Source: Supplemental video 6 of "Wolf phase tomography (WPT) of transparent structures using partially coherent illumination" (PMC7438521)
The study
The authors present a label-free method that computes refractive index (RI) maps from three phase-shifted images taken with white light on a modified phase-contrast microscope. They test it on microbeads, sperm cells and neurons.

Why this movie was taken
It is part of the live-cell demonstration. Primary hippocampal neurons from Sprague-Dawley rat embryos, untreated and unstained, were plated on poly-D-lysine in a six-well plate, grown for 2 days in vitro, then imaged for about 4 days in an incubation system (×10/0.3 NA objective). This is one enlarged region of a whole-well mosaic. Single panel. Colour is computed RI, not fluorescence: the colour bar runs from 1.31 (black, dark blue) through light blue, green, yellow and red to 1.42 (white). The printed clock runs from 0 to 94 h over 62 frames, about 1.5 h per frame if evenly spaced. Scale bar 50 µm; the paper's stated tile size (214 × 204 µm) looks smaller than this bar implies, so the exact field size is unsure.

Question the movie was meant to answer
How do the cells' shape, arrangement and refractive index behave over several days in culture, across the field and in individual cells?

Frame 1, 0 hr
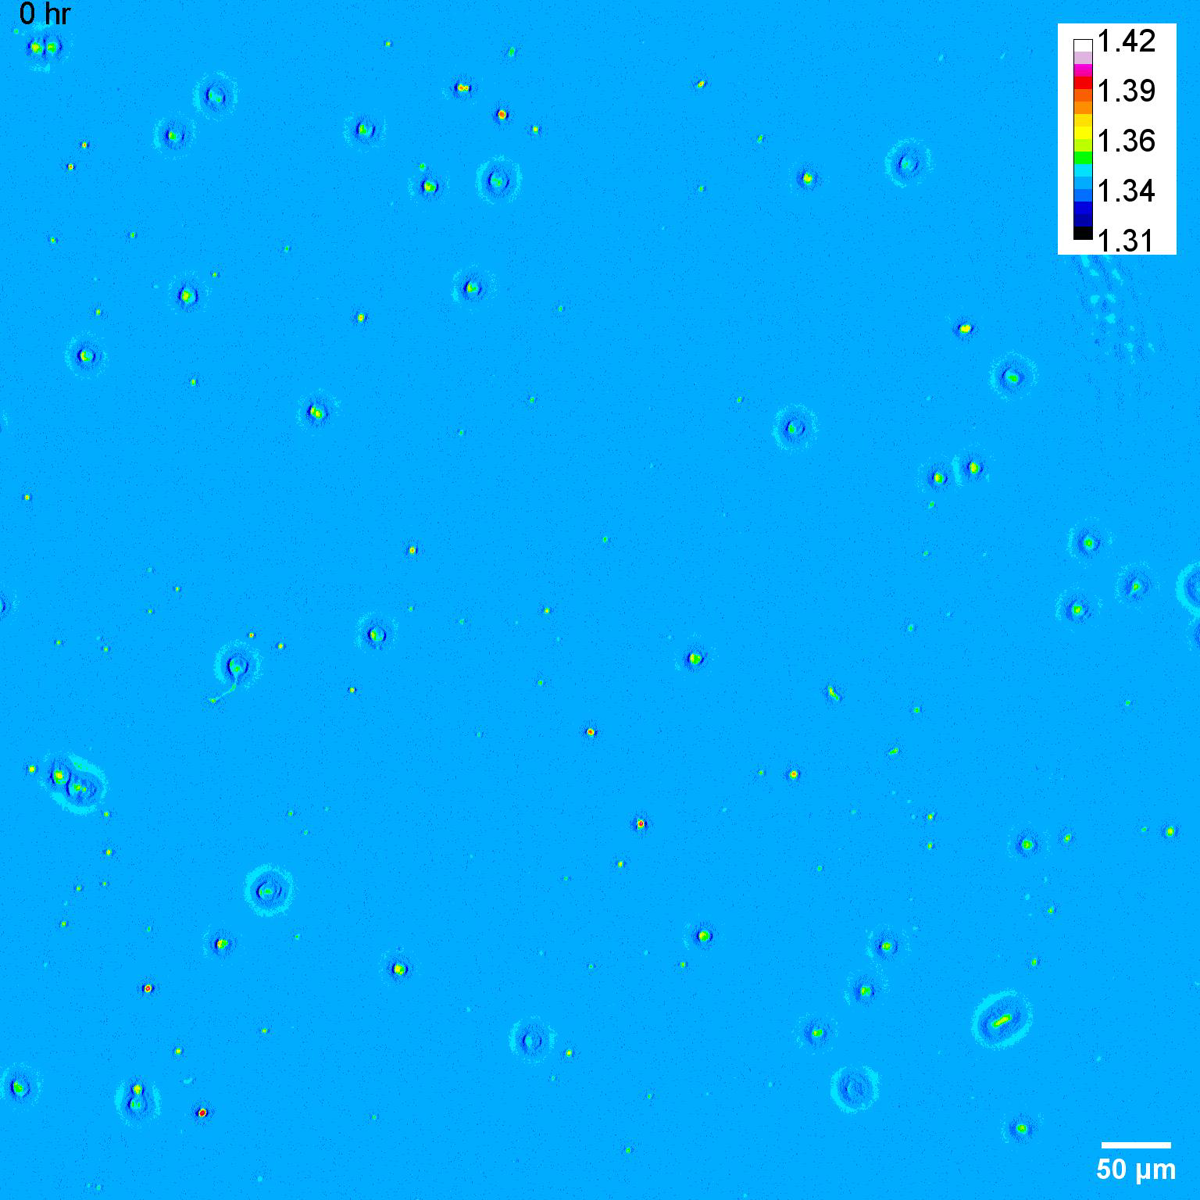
Embryonic hippocampal neurons, dissociated and so stripped of their processes, are here rebuilding their form on poly-D-lysine, a positively charged coating that holds their membranes. In such cultures, actin-driven growth cones normally pull out several short neurites, microtubules stabilise them, and one becomes the axon while the others become dendrites. Preparations like this usually also carry a few glia or progenitors, which can divide. No dye is present: refractive index rises with the concentration of dry mass, mostly protein, so the movie can follow how cells spread, compact, grow or die over four days.

At the start the culture is sparse and mostly unconnected. Most cells are isolated, rounded somata with indices of about 1.35-1.36 against medium near 1.34; the rings around them are phase-contrast halos, not cell structure. One cell on the left has extended a single short process with a small swelling at its tip, probably a growth cone. After two days in vitro I would expect more neurites, so these cells may be slow to grow or damaged, or their processes may be too thin to register. A few cells touch as pairs. One large, pale, rounded cell at lower right holds a straight dense bar about 13 µm long, which resembles metaphase chromosomes seen edge-on, so it is probably a dividing progenitor or glial cell. The many tiny particles, some reaching 1.38-1.39, are probably dead-cell fragments and shrunken, condensed cells left from dissociation.

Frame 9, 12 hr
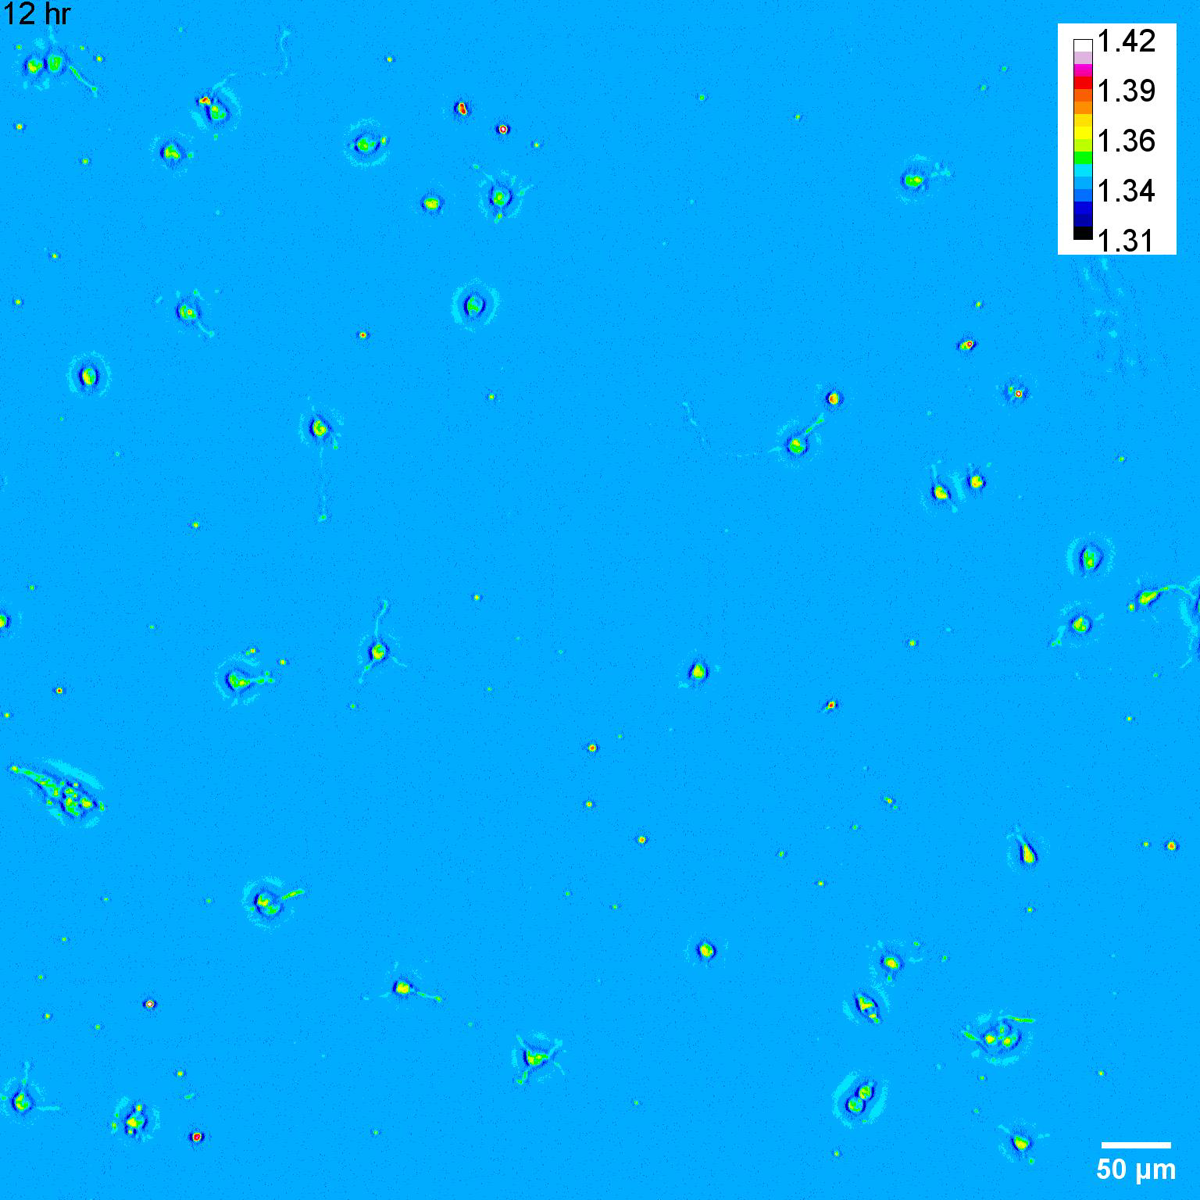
The neurons are now polarising while at least two other cells divide. Most rounded somata have broken symmetry and sprouted neurites, so the earlier worry that they were broadly damaged looks wrong. Short processes appear by about 4-6 h, then a few cells send out one much longer, thinner process: the right-of-centre neuron's reaches roughly 90 µm, mostly after 6 h, and a neuron near the top sends out one of similar length. These are candidate axons, probably advancing as actin probes ahead and microtubules fill in behind. Other neurites are still exploratory: the left neuron's original process shrinks to a stub within 1-3 h as a thicker one grows on its opposite side.

The lower-right cell's dense bar separates into two joined masses at 1 h and two bodies by 3 h, the sequence expected of anaphase and cleavage, so it was in metaphase at the start. By 12 h its progeny bear short processes. A large pale cell near the bottom also becomes two bodies between 3 and 4 h. Neurons do not normally divide, so both parents were probably progenitors or glia.

Many somata now read nearer 1.36, suggesting denser cytoplasm, though focus could contribute. One soma near the right side collapses between 7 and 9 h to a small core near 1.39, probably dying.

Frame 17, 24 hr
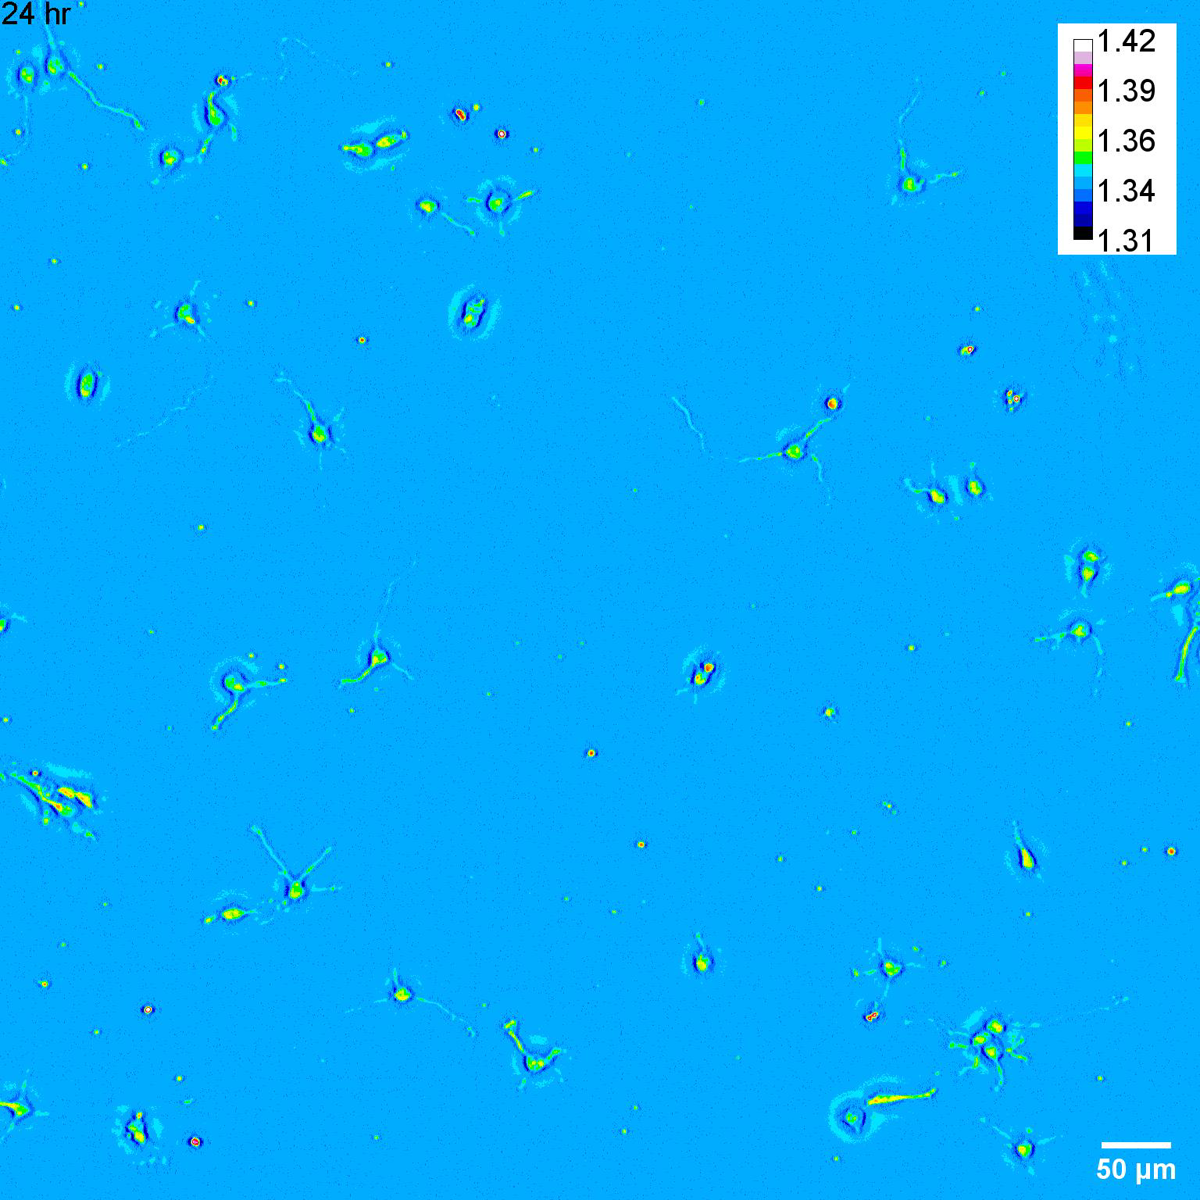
The neurons are now sorting their neurites while probable progenitors keep adding cells. The top-left neuron roughly doubles one process to about 80 µm, the upper-right neuron grows one of similar length, and the neuron near the top extends the longest, from about 90 to 145 µm by 21 h. A left-of-centre neuron's long process fades by about 17 h and another grows on the opposite side, but a faint thread stays on the old course, so it may have thinned rather than retracted. In other hippocampal cultures, actin waves briefly widen neurites and drive bursts of transport and growth [PMC4805541], which could explain such changes.

Near the top, an elongated cell draws in its process and rounds up at 21 h, and two mirror-image spindle cells hold its place by 23 h, so it has divided. The round upper-centre cell also becomes two bodies by 23 h. At lower left one rounded cell gives two by 13 h; they separate by 15 h and grow neurites from opposite ends, and are probably sister neurons, though a tight doublet coming apart would look similar. In the bottom pair, one sister grows a thick, dense process while the other stays pale and round.

One lower-right cell balloons into a thin-rimmed sphere at 17 h, then collapses by 18 h to a remnant near 1.39. It probably lost volume control and ruptured, leaving condensed remains.

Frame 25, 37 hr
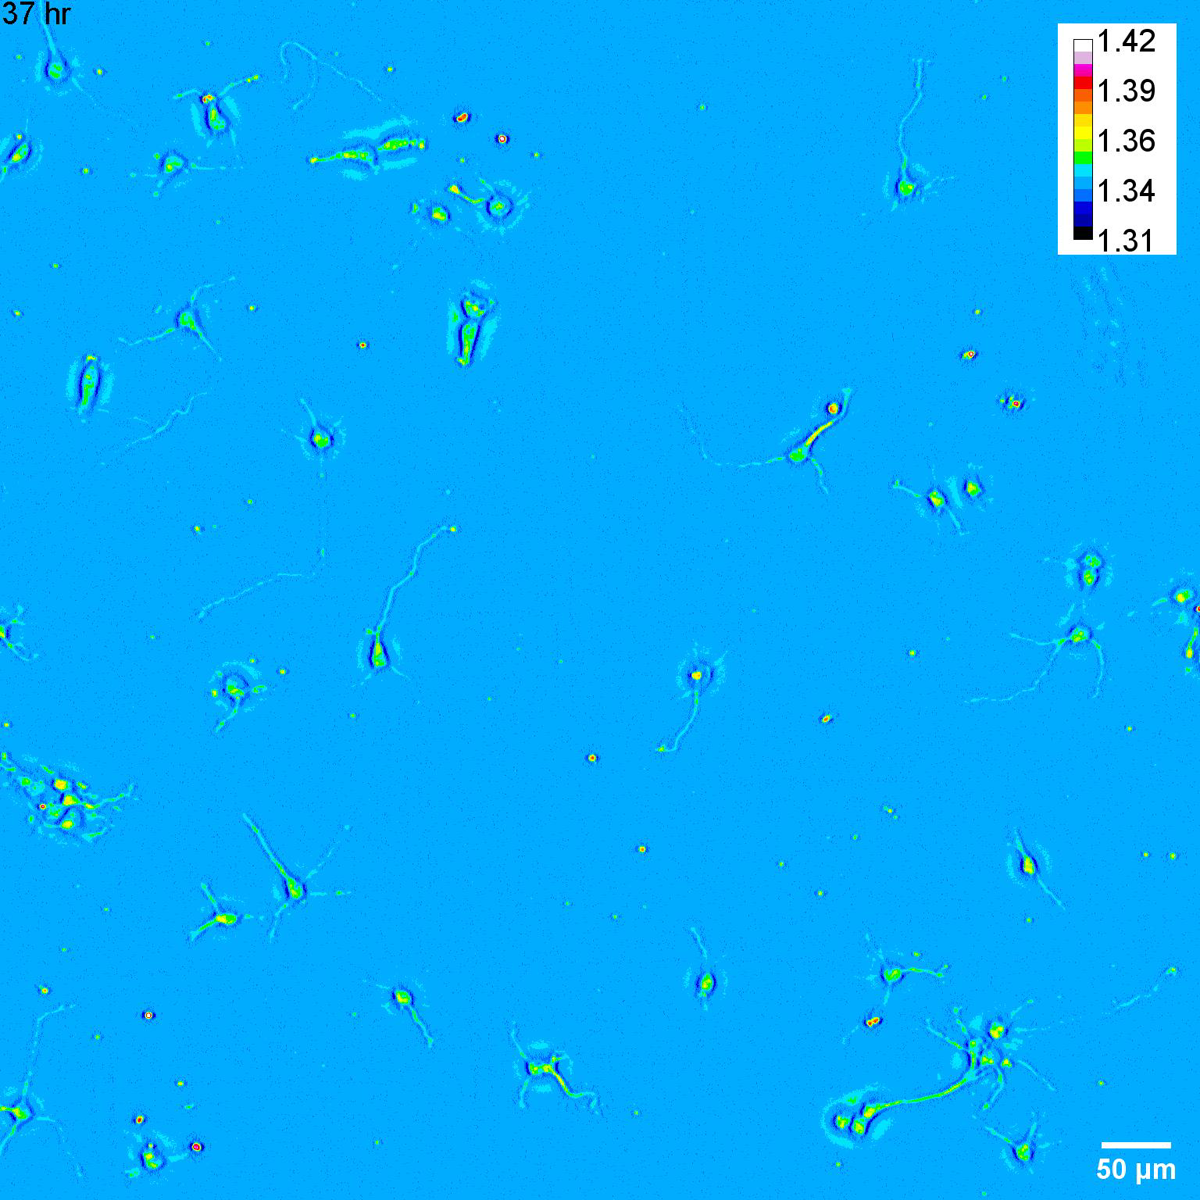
Several neurons now extend one long, axon-like process, while others keep switching. The left-of-centre neuron's upward process shortens as the faint thread on its opposite side thickens again. This process reaches about 90 µm by 29 h, turns by 31-32 h and approaches 180 µm by 34-37 h. Probably, actin in the growth cone steers the turn while microtubules fill in behind. The neuron just below it thickens and lengthens one process to about 110 µm, and a rival on its opposite side, about 65 µm long at 35 h, is gone by 37 h, consistent with material being channelled into a winner. The neuron near the top goes furthest: its process reaches about 185 µm, touches the upper pair of sister cells by about 34 h and carries a side branch by 37 h. By contrast, a bottom-left neuron's long process fades, then another that grew in a different direction.

Cells also begin to meet. The dense lower-right cell's thick process reaches a neighbouring cluster by about 34 h while its soma stays beside the pale partner; the contact alone does not show a synapse. The pale partner appears as two bodies at 37 h, probably another division. At top left, a soma shifts about 55 µm, mostly between 29 and 32 h, along a process it had already sent out, as migrating neurons do.

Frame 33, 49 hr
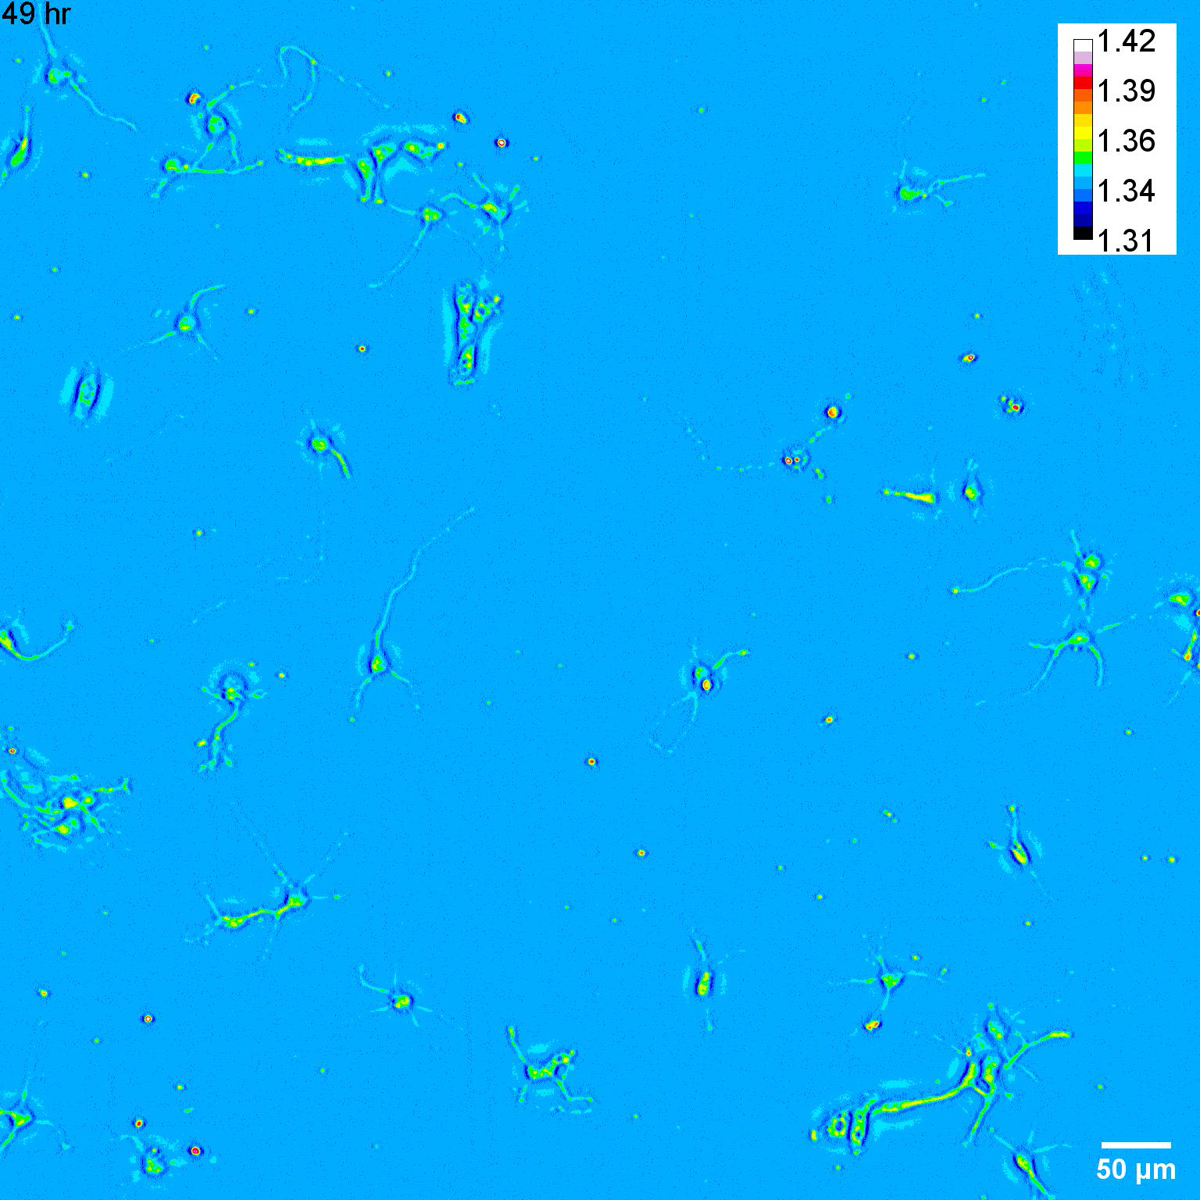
The two upper groups of probable progenitors or glia divide almost together. At 43 h both upper-centre cells round up, each holding a dense bar, the two bars nearly at right angles, as expected of two metaphase plates; by 49 h the group has re-elongated with extra bodies. The upper sister pair becomes four cells between 41 and 43 h. Each group was last seen dividing at about 21-23 h, so the near synchrony probably reflects a shared cycle of roughly 20 h.

Neurons meanwhile keep long processes whose thickness varies, so fading need not mean loss. The left-of-centre neuron's roughly 180 µm process dims to broken traces from 38 h, yet the traces hold the same bent course and a side branch with a swollen tip grows from near the bend by 43 h; a short, thick process also stands at the soma by 49 h. The upper-right neuron's upward process dims at 40-41 h, returns at 43-44 h and dims again, while a sideways one thickens. The neuron below the first keeps its long process, now about 130 µm. At lower left, the upward process fades as a dense bridge to the neighbour forms between 48 and 49 h, perhaps by transport or local swelling.

The right-of-centre neuron dies between 46 and 48 h: its soma collapses to cores near 1.39 or higher and its processes bead, consistent with cytoskeletal breakdown.

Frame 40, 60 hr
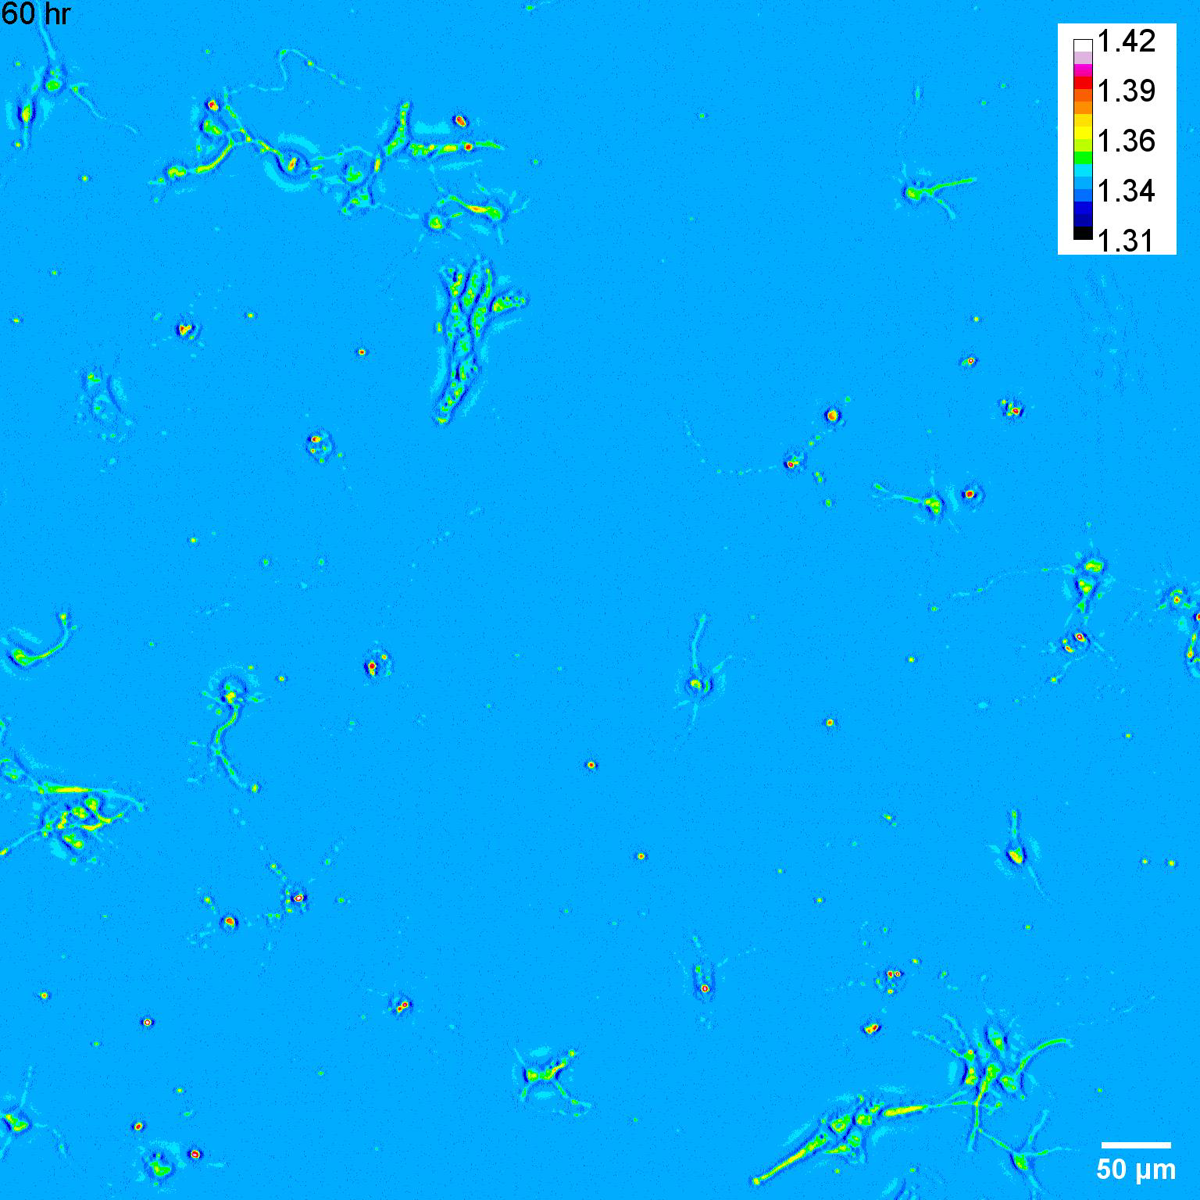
The isolated neurons are now dying in a wave, while the probable progenitor or glial groups divide and expand. About ten neurons die: each soma collapses to cores near 1.38-1.39 and its neurites break into beads, the pattern of condensation and cytoskeletal breakdown seen earlier. An upper-left neuron and one of the lower-left bridged pair condense by 51 h and its partner by 52 h, so the dense bridge probably reflected swelling before death rather than useful transport. The neuron with the 130 µm process condenses at 52 h, before that process fragments by 54 h. The left-of-centre neuron's long process brightens again along its old bent course by 55 h, yet the cell is dead by 57 h, so a long, retained process does not protect.

Sparse neurons may lack trophic support from neighbours, a known cause of death within days at low plating density [PMC4102532], though imaging or medium stress is possible and a few isolated cells persist.

The upper-centre cluster lengthens from about 75 to 120 µm. At 58 h it holds three or four short dense bars, two of them nearly parallel, and by 60 h it has more bodies, so another round of division probably follows the last by about 15 h. A cell in the top strand rounds around a bar at 60 h. The lower-right cluster also extends a thick new process, and the top groups become linked.

